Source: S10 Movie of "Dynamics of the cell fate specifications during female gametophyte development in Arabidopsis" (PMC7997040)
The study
The authors film living Arabidopsis thaliana ovules cultured in vitro and profile gene expression in isolated cells, to learn when and how the cells of the female gametophyte (egg cell, central cell, two synergid cells, three antipodal cells), which lies inside the ovule, take on their identities.

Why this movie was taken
To follow three related aspartyl proteases, each fused to the green fluorescent protein mClover and driven by its own promoter, after the gametophyte has divided into cells. Three recordings are joined in order, one ovule each: CDR1-LIKE2-mClover, CDR1-LIKE1-mClover, then CDR1-mClover. The lines are in the Columbia background; no mutant is mentioned for this movie. Left panel: green fluorescence alone; right panel: apparently the same green over a bright-field view of the ovule. Images every 15 min, played at 15 frames per second; the printed clock is hr:min and probably restarts with each recording (00:00 on the first frame, 29:45 on the last). Scale bar 20 µm.

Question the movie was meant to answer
Where in the ovule does each of the three fusion proteins appear, and how does its signal change over time?

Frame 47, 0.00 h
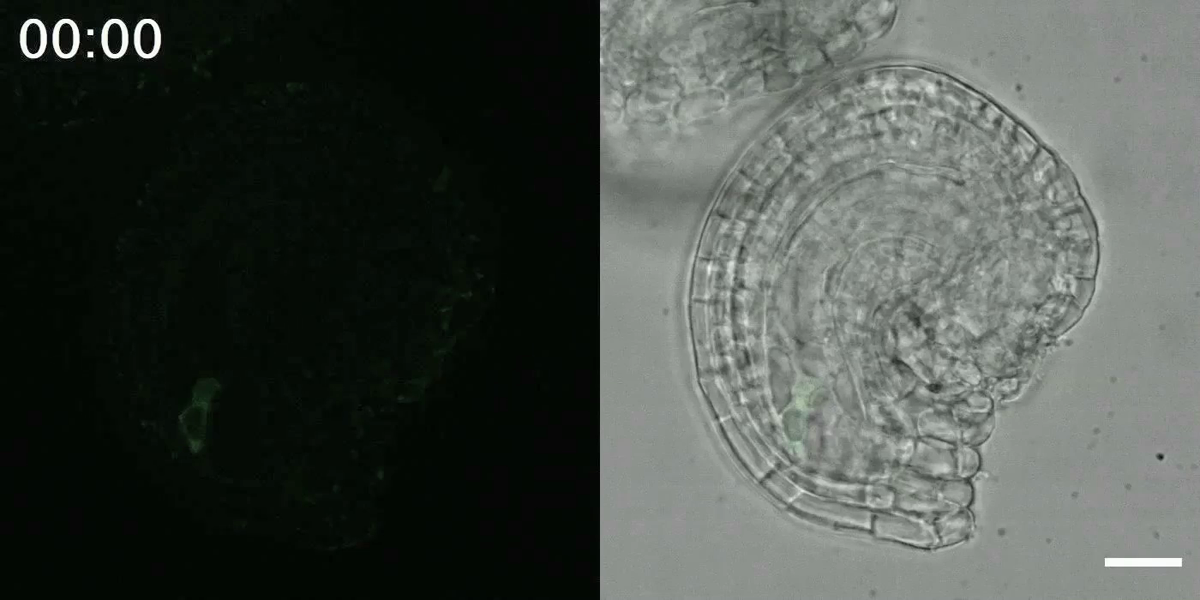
This is an Arabidopsis ovule in culture, with two integuments wrapped around a curved embryo sac. The female gametophyte normally arises from one haploid spore through three rounds of nuclear division, and its eight nuclei are then walled off into seven cells. The egg cell and two synergids sit toward the micropyle, where the pollen tube enters. The large central cell lies behind them, and the antipodals are at the chalazal end. Neighbouring cells that share an origin must therefore adopt different fates, probably guided by position and by signals between them. Because each protease fusion is driven by its own promoter, mClover reports both which cells make the protein and where it accumulates.

In this first recording, CDR1-LIKE2-mClover is already present, but weakly, and only in the micropylar part of the sac; the central cell and antipodal regions show no clear signal. The fusion outlines one elongated profile, with a fuller chalazal part and a thin rim around a dark micropylar space. That space is probably a vacuole, and a micropylar vacuole fits an egg cell better than a synergid, though overlapping cells could look similar. Expression has probably begun only recently. The faint flecks at the ovule's edge are probably autofluorescence.

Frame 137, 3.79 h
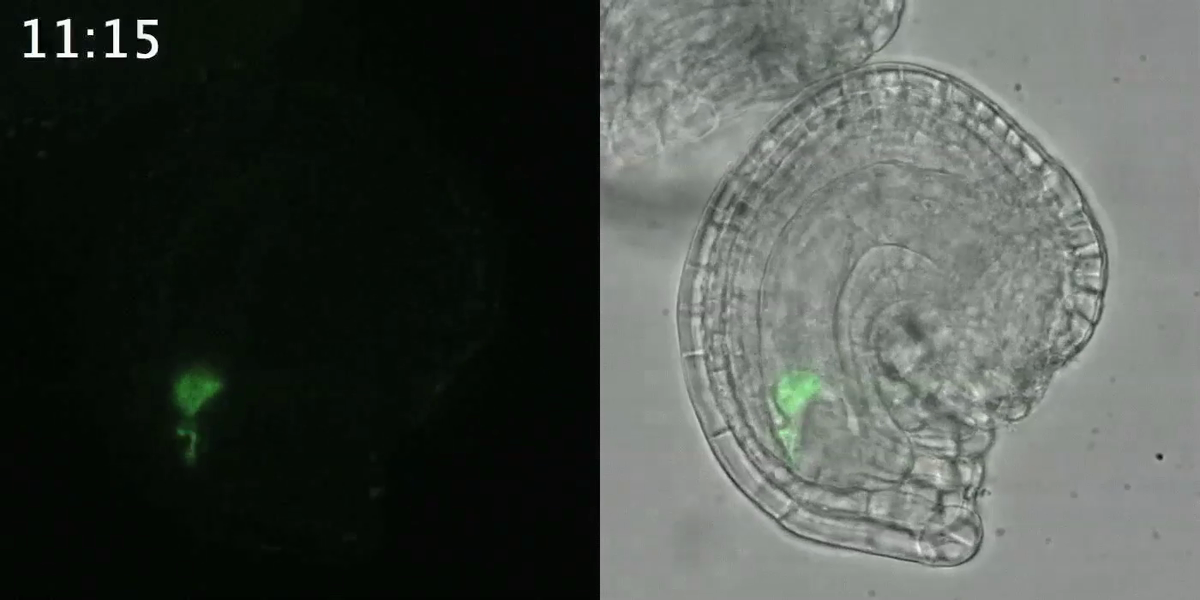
By 11:15 on the printed clock, the cell marked by CDR1-LIKE2-mClover has built up much more of the fusion protein. The signal climbs from faint through 01:45 to clearly brighter by 05:45, is nearly four times its starting level by 09:00, and then changes little to 11:15. Sustained promoter activity with synthesis outpacing turnover fits the climb, though mClover maturation and a shift in focal plane could contribute.

The protein stays in this one micropylar profile, with no clear signal in the central cell or antipodal regions, so expression looks cell-specific. It concentrates in the chalazal end, which broadens from about 9 to 15 µm, while the micropylar part keeps only thin strands, probably cytoplasm squeezed around a vacuole. That polarity strengthens the egg cell reading, since mature Arabidopsis eggs carry their nucleus chalazally and a large vacuole micropylarly. From 03:45 to 09:15 the chalazal signal surrounded a darker area, possibly the nucleus; it now looks filled, perhaps because the optical section lies above or below that area.

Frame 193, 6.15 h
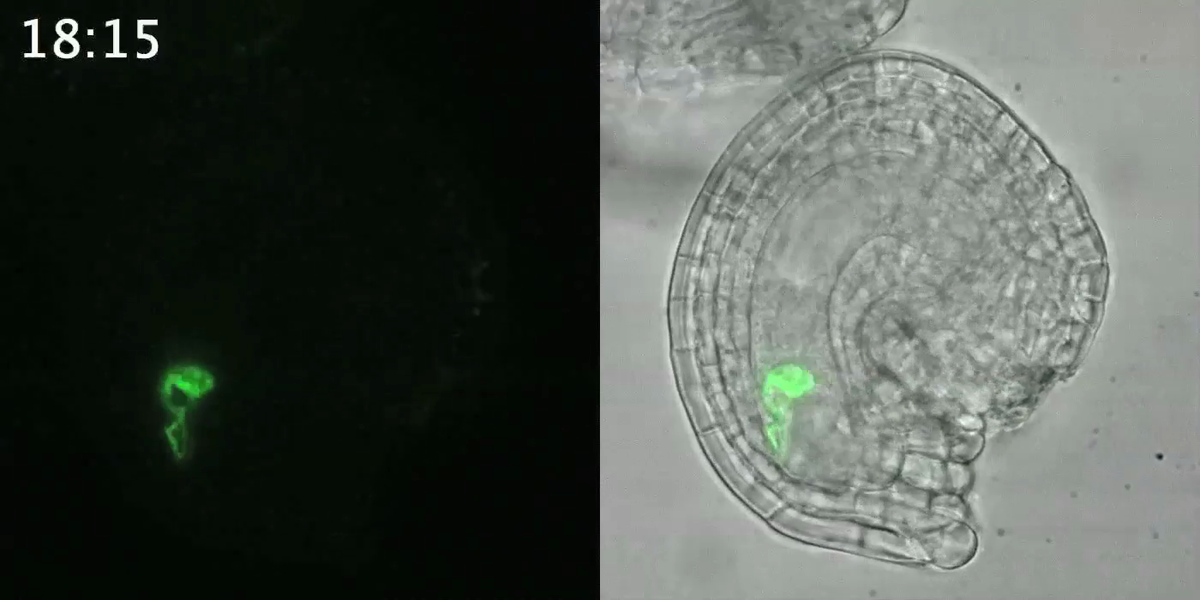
The cell marked by CDR1-LIKE2-mClover keeps accumulating the fusion after cellularization, but not in a steady climb. The signal dips slightly at 12:15 and 14:45, rises by about a quarter between 15:00 and 15:30, and is strongest at 18:15. Continued synthesis of a fairly stable protein would explain the late gain, while the dips, and part of that step, are probably focus changes. Expression remains confined to this profile, with no clear signal in the central cell or antipodal regions.

From 15:45 the cell shows a new internal layout. A round, dark compartment opens just micropylar to the chalazal cap, and by 17:30 a smaller, less dark body sits within the cap itself. The compartment is probably vacuole, since the fusion is more fully absent from it; the dimmer body in the cap is the better candidate for the nucleus, with cytoplasm above and below it. By 18:15 the cap is bright and the compartment beneath it is sharply dark, while a narrow waist sets off a small, thinly rimmed micropylar pocket. The fusion is therefore probably in cytoplasm or endomembranes, though the rim could include secreted protein.

Chalazal to this cell, the central cell shows a clearer lumen, probably vacuole, beyond granular cytoplasm. The ovule also enlarges slightly, suggesting that it is still growing in culture.

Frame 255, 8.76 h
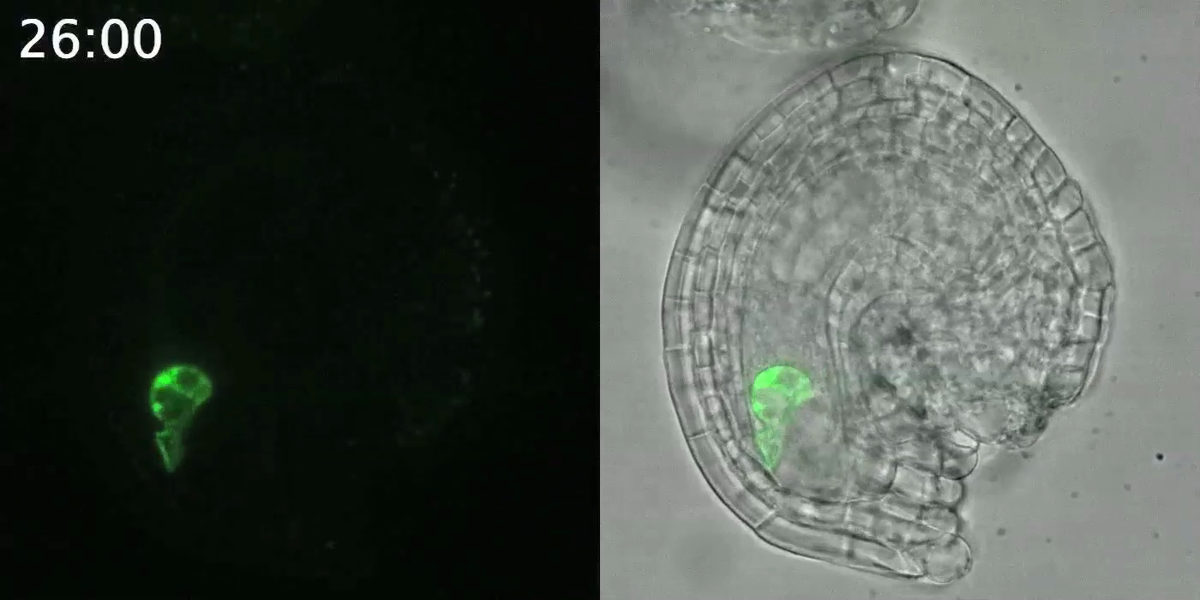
The cell marked by CDR1-LIKE2-mClover now looks like a polarised, probably mature egg cell, and its fusion level reaches a plateau. The signal keeps rising to a maximum at about 20:15 to 20:30, then settles slightly lower and stays nearly level to 26:00, so turnover has probably caught up with synthesis. From about 19:00 a round, dimmer body appears repeatedly inside the bright chalazal cap, ringed by signal; its position and shape suggest the nucleus. The larger and darker spaces on its micropylar side, crossed by bright strands at 26:00, are probably vacuole.

The perinuclear ring, strands and cell outline suggest that the protease sits in the ER or cytoplasm, with secretion to the cell surface possible but unresolved. No clear signal appears in neighbouring gametophyte cells, so expression remains specific to this cell.

From about 22:15 several pale, rounded patches appear over the central cell's broad clear lumen. They could be integument cells just above or below the sac coming into focus, or cytoplasmic strands subdividing the vacuole; without a label in the central cell the two cannot be separated.

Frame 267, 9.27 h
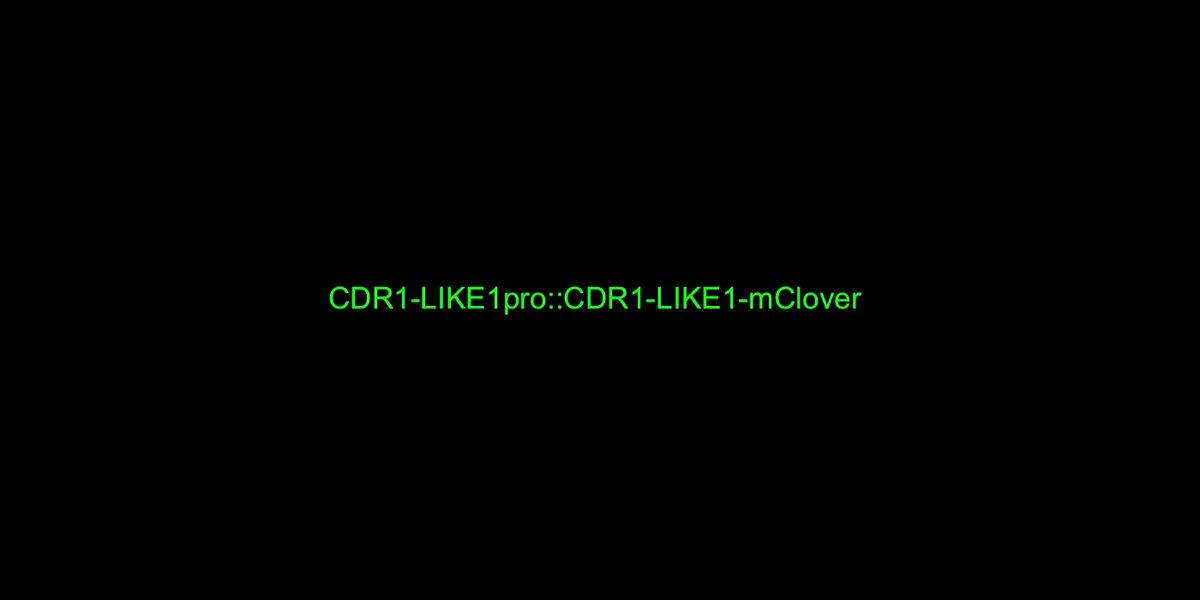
The egg cell, as I read it, holds CDR1-LIKE2-mClover at a roughly steady level through 27:15, when this recording ends, with only small fluctuations in brightness. Production and turnover are therefore probably close to balanced.

The cell's overall polarity is stable while its interior keeps moving. The dim, nucleus-like body stays inside the chalazal cap, but the strands around the vacuolar spaces change shape between successive 15 min images, probably through cytoplasmic streaming and vacuole remodelling, though small focus shifts could add to this. To the end, the central cell, antipodal region and neighbouring micropylar cells show no clear signal. Expression thus remained confined to one cell for about 27 h.

The movie now turns to CDR1-LIKE1-mClover in another ovule, so the loss of signal here is not biological. The question becomes whether this related protease marks the same cell. Brightness and timing will be hard to compare directly, because the two ovules may be at different stages.

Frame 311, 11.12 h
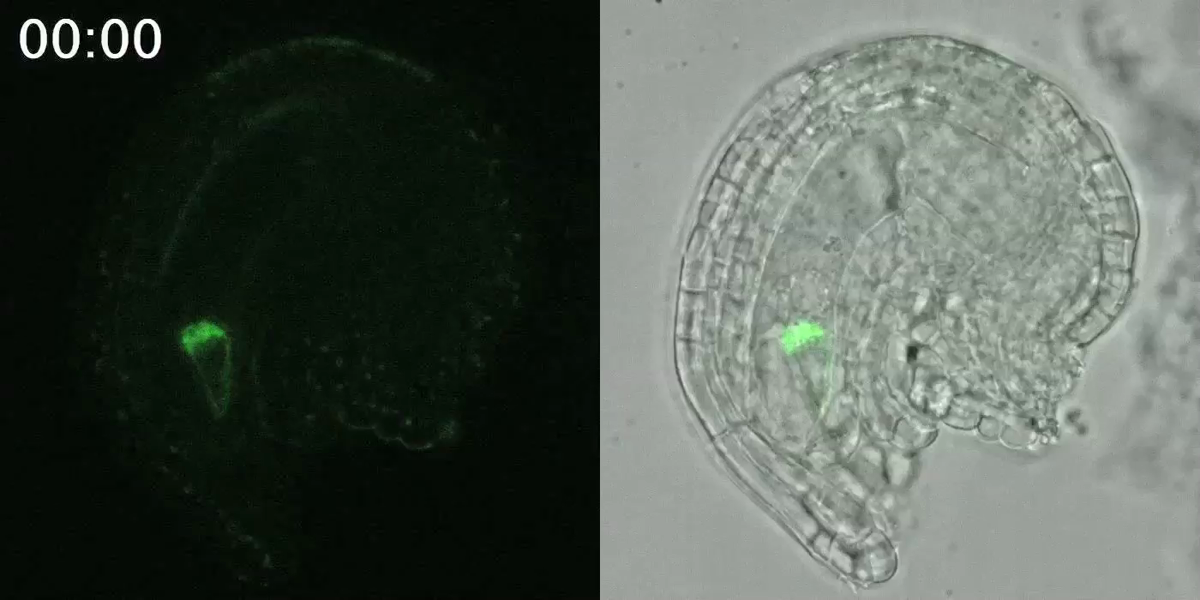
CDR1-LIKE1-mClover also marks a single cell at the micropylar end of the sac, so this second protease appears in a cell of the same type. The fusion fills a bright chalazal cap and thinly outlines a body tapering toward the micropyle around a dark interior, probably the vacuole. Cytoplasm packed chalazally with a micropylar vacuole again fits an egg cell; in mature Arabidopsis synergids that polarity is typically reversed.

Unlike the first ovule, this cell is strongly labelled and polarised from 00:00. It was probably already further along in differentiation when imaging began, though a stronger promoter or different imaging settings could also explain the brightness, and the onset of expression is not captured here.

The pale region beside it, perhaps a synergid, and the large, clear central cell show no comparable signal. The faint lines and specks in the integuments and funiculus are probably autofluorescence from walls and plastids.

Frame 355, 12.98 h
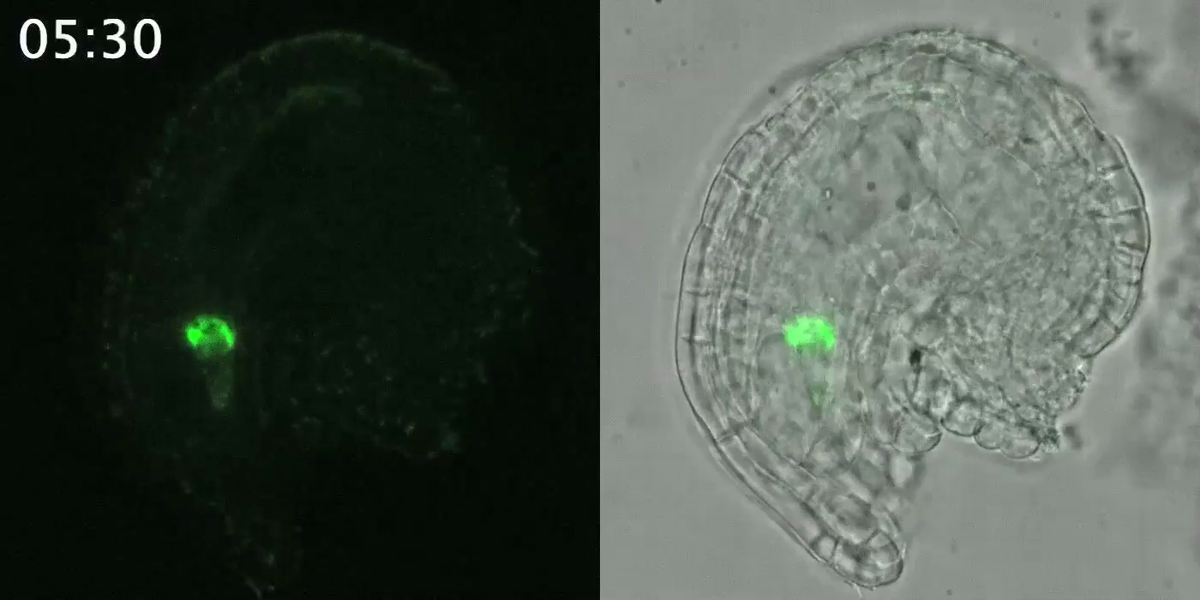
The egg cell, as I read it, begins to gain CDR1-LIKE1-mClover, most of it in the chalazal cytoplasm. The cell's total signal is level until about 03:30, then climbs by roughly two-thirds by 05:30, when the cap is fuller and much brighter. Continued synthesis probably contributes. However, the central cell's lumen and the integument walls also look different by 05:30, so the ovule has probably shifted relative to the focal plane, and part of the gain may be optical.

From about 02:45 the signal arches over a dimmer area, and by 05:30 it curves around more of it. This may be the nucleus with the protein excluded from it, the arrangement I inferred for CDR1-LIKE2, although a vacuole pocket is possible. The micropylar part changes from a sharp rim around a dark interior to a diffuse, weakly labelled taper, which would fit a section grazing the thin peripheral cytoplasm rather than the vacuole filling with protease.

The central cell and neighbouring micropylar cells still show no clear signal, so expression remains specific to this cell.

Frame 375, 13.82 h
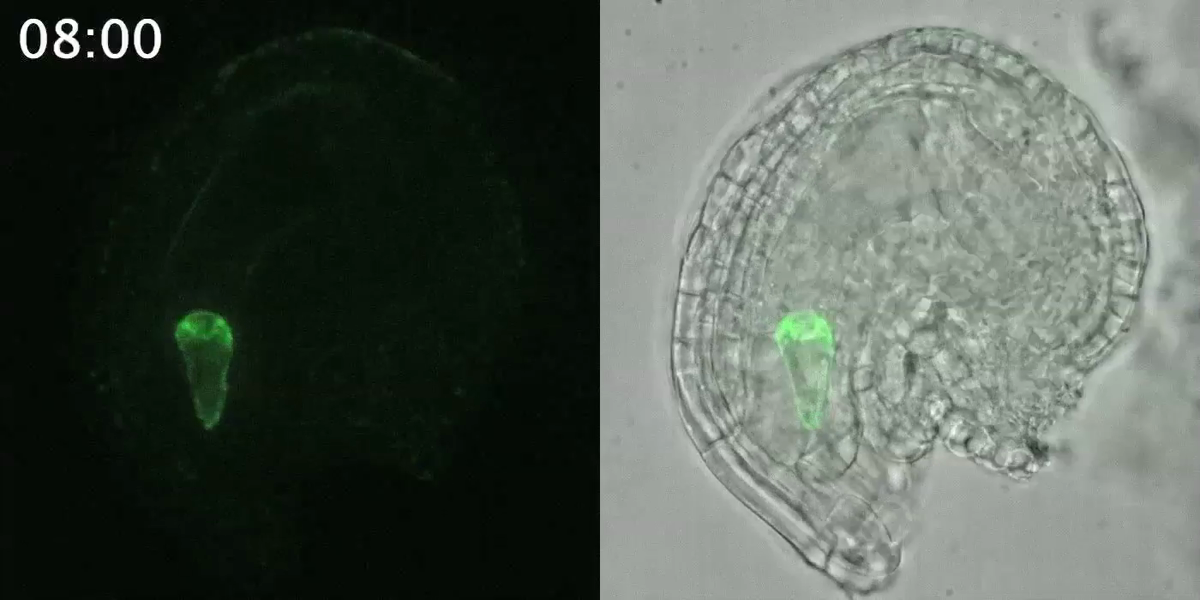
The egg cell, as I read it, still has the same polarity, and more of its organisation is now in view. CDR1-LIKE1-mClover outlines the whole cell, from a rounded chalazal cap down thin side walls to a narrow micropylar tip. The rim sharpens gradually from 06:45. The central cell and integument walls change appearance alongside it, so the focal plane has probably moved back toward the cell's middle. This supports my view that the diffuse taper at 05:30 was a grazing section.

At 07:45 the fusion forms a ring around a dimmer round body in the cap, strengthening the nucleus reading; perinuclear ER would give that pattern. The intense patches flanking the cap persist through 07:15, then give way to a more even network, through cytoplasmic rearrangement, refocusing or both, so dimming need not mean protein loss.

The vacuolar region glows weakly, perhaps from out-of-focus cytoplasm, although some protease entering the vacuole is possible. The rim could be cortical cytoplasm or secreted protein. Neighbouring gametophyte cells remain unlabelled; the faint line along the central cell is probably autofluorescence from the sac boundary.

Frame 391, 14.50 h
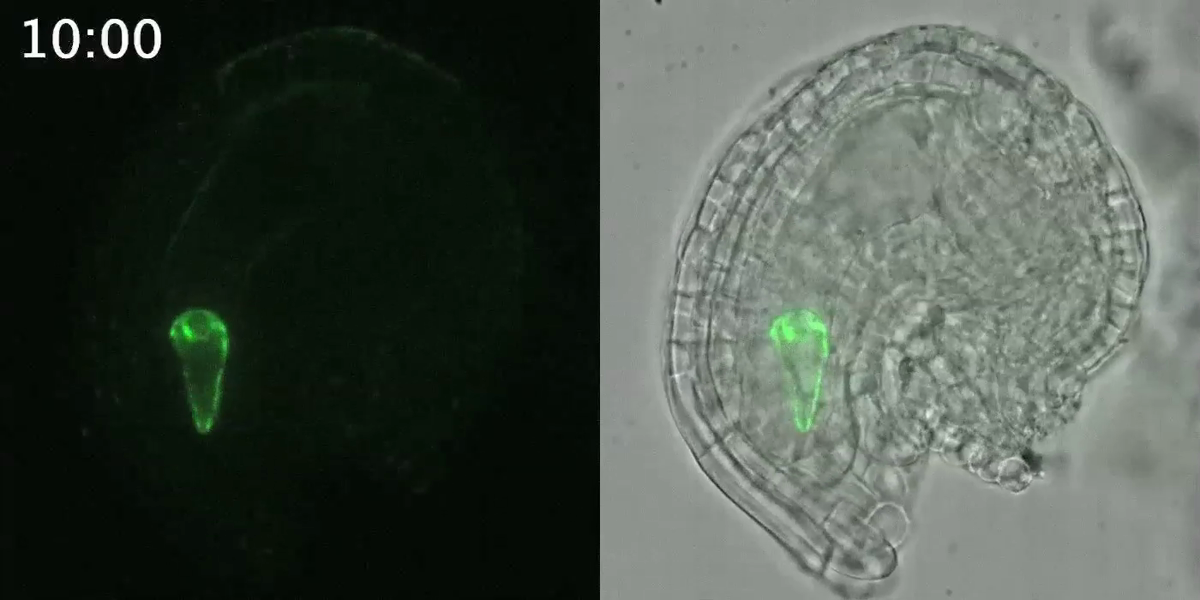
The egg cell, as I read it, keeps its polarity and gains more CDR1-LIKE1-mClover, about a quarter over these two hours, while the cytoplasm holding the protein keeps rearranging. Continued synthesis would explain the gain, though the sharper section may add to it. The dimmer, nucleus-like body stays in the chalazal cap, but the signal around it is redistributed. It forms a ring at 08:15, brightens along the micropylar side of that body by 09:00, and gathers into uneven patches from 09:15. By 10:00 bright patches flank the cap again, supporting my view that their earlier fading was not protein loss. Streaming cytoplasm or ER regrouping around the nucleus would fit, with small focus shifts contributing.

From 09:45 the side wall and micropylar tip are outlined more sharply, and the interior looks somewhat darker against them. That favours a large vacuole with little protease inside, so the earlier weak glow was probably mostly out-of-focus cytoplasm. The rim could still be either cortical cytoplasm or secreted protein. The central cell and neighbouring micropylar cells still show no clear signal.

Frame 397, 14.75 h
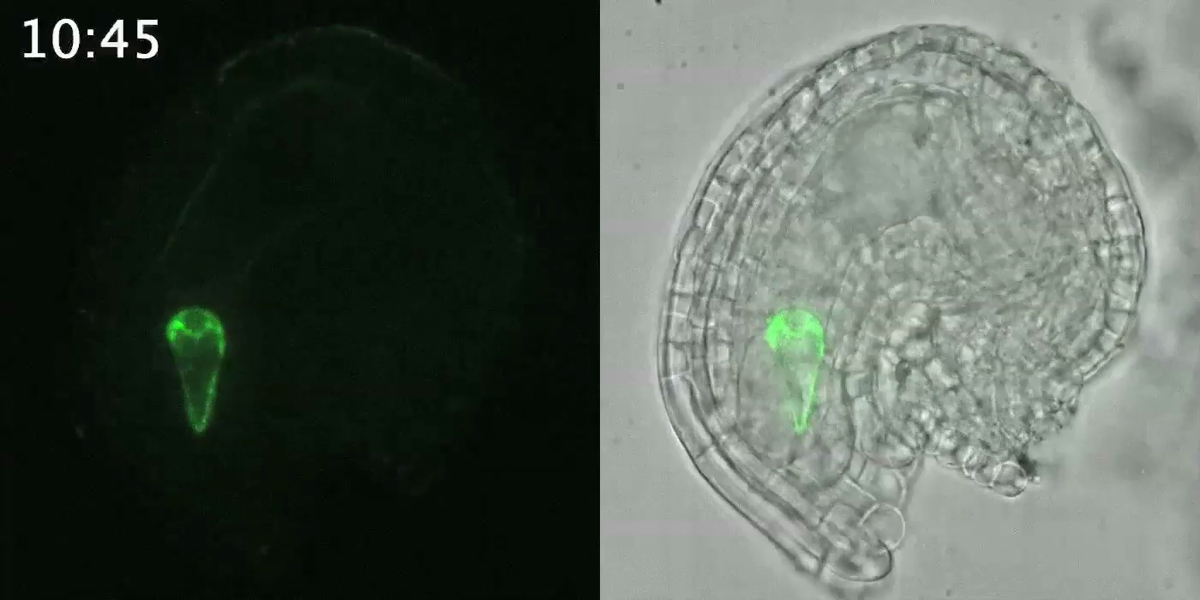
The egg cell, as I read it, shows little change in its CDR1-LIKE1-mClover or its polarity over these 45 min. The interval is too short to tell a true balance of synthesis and turnover from a pause within the slow gain seen since 08:00. Only the cytoplasm in the chalazal cap visibly rearranges. The protein stays thickest on the two flanks of the dim, nucleus-like body, and by 10:45 a jagged bright band joins them along its micropylar side, where cytoplasm would lie between nucleus and vacuole. A similar band came and went around 09:00, which suggests reversible streaming or ER remodelling rather than a developmental step, although a slight focus change could contribute.

The central cell's clear lumen also changes outline slightly, and the integument walls change with it, so I would not read this as vacuole growth. The central cell still shows no clear fusion signal, even directly against the labelled cap, so expression remains cell-specific.

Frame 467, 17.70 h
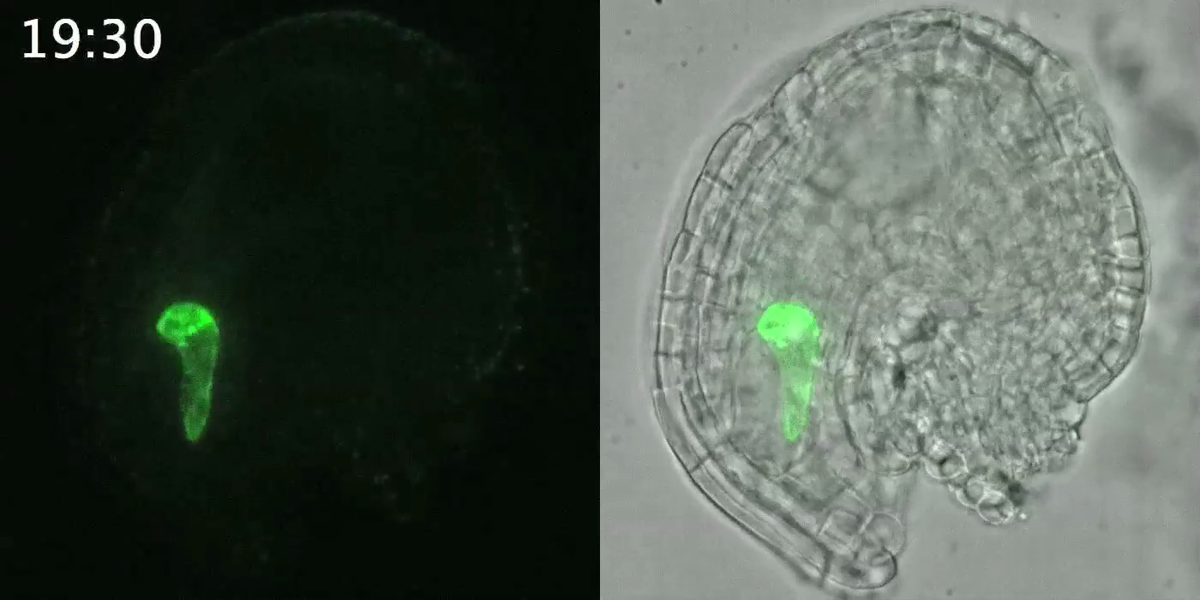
The egg cell, as I read it, goes on accumulating CDR1-LIKE1-mClover and changes shape while keeping its polarity. Its total signal rises gradually by more than half from 10:45 to 19:30, while autofluorescence in the integuments stays flat, so continued synthesis is the likely cause. From about 11:45 to 12:15 its chalazal cap begins to bulge sideways, away from the funiculus, around a dim rounded pocket; the lobe is distinct by 14:30 and by 19:30 overhangs a narrower micropylar body. The cell also lengthens by roughly an eighth. In mature Arabidopsis eggs the chalazal wall is thin or incomplete, so the cap could probably swell into the central cell's space. The pocket may be a small vacuole pushing the lobe out, although a tilting ovule could exaggerate the overhang.

The nucleus-like body stays in the cap beside the lobe, and the protease band on its micropylar side repeatedly thickens and thins, which supports reversible cytoplasmic or ER remodelling. Only at 19:30 does the cap turn patchy and hide that body, with the micropylar part more evenly labelled; so abrupt a change is probably refocusing. The ovule enlarges slightly, consistent with continued growth. Neighbouring gametophyte cells still show no clear signal.

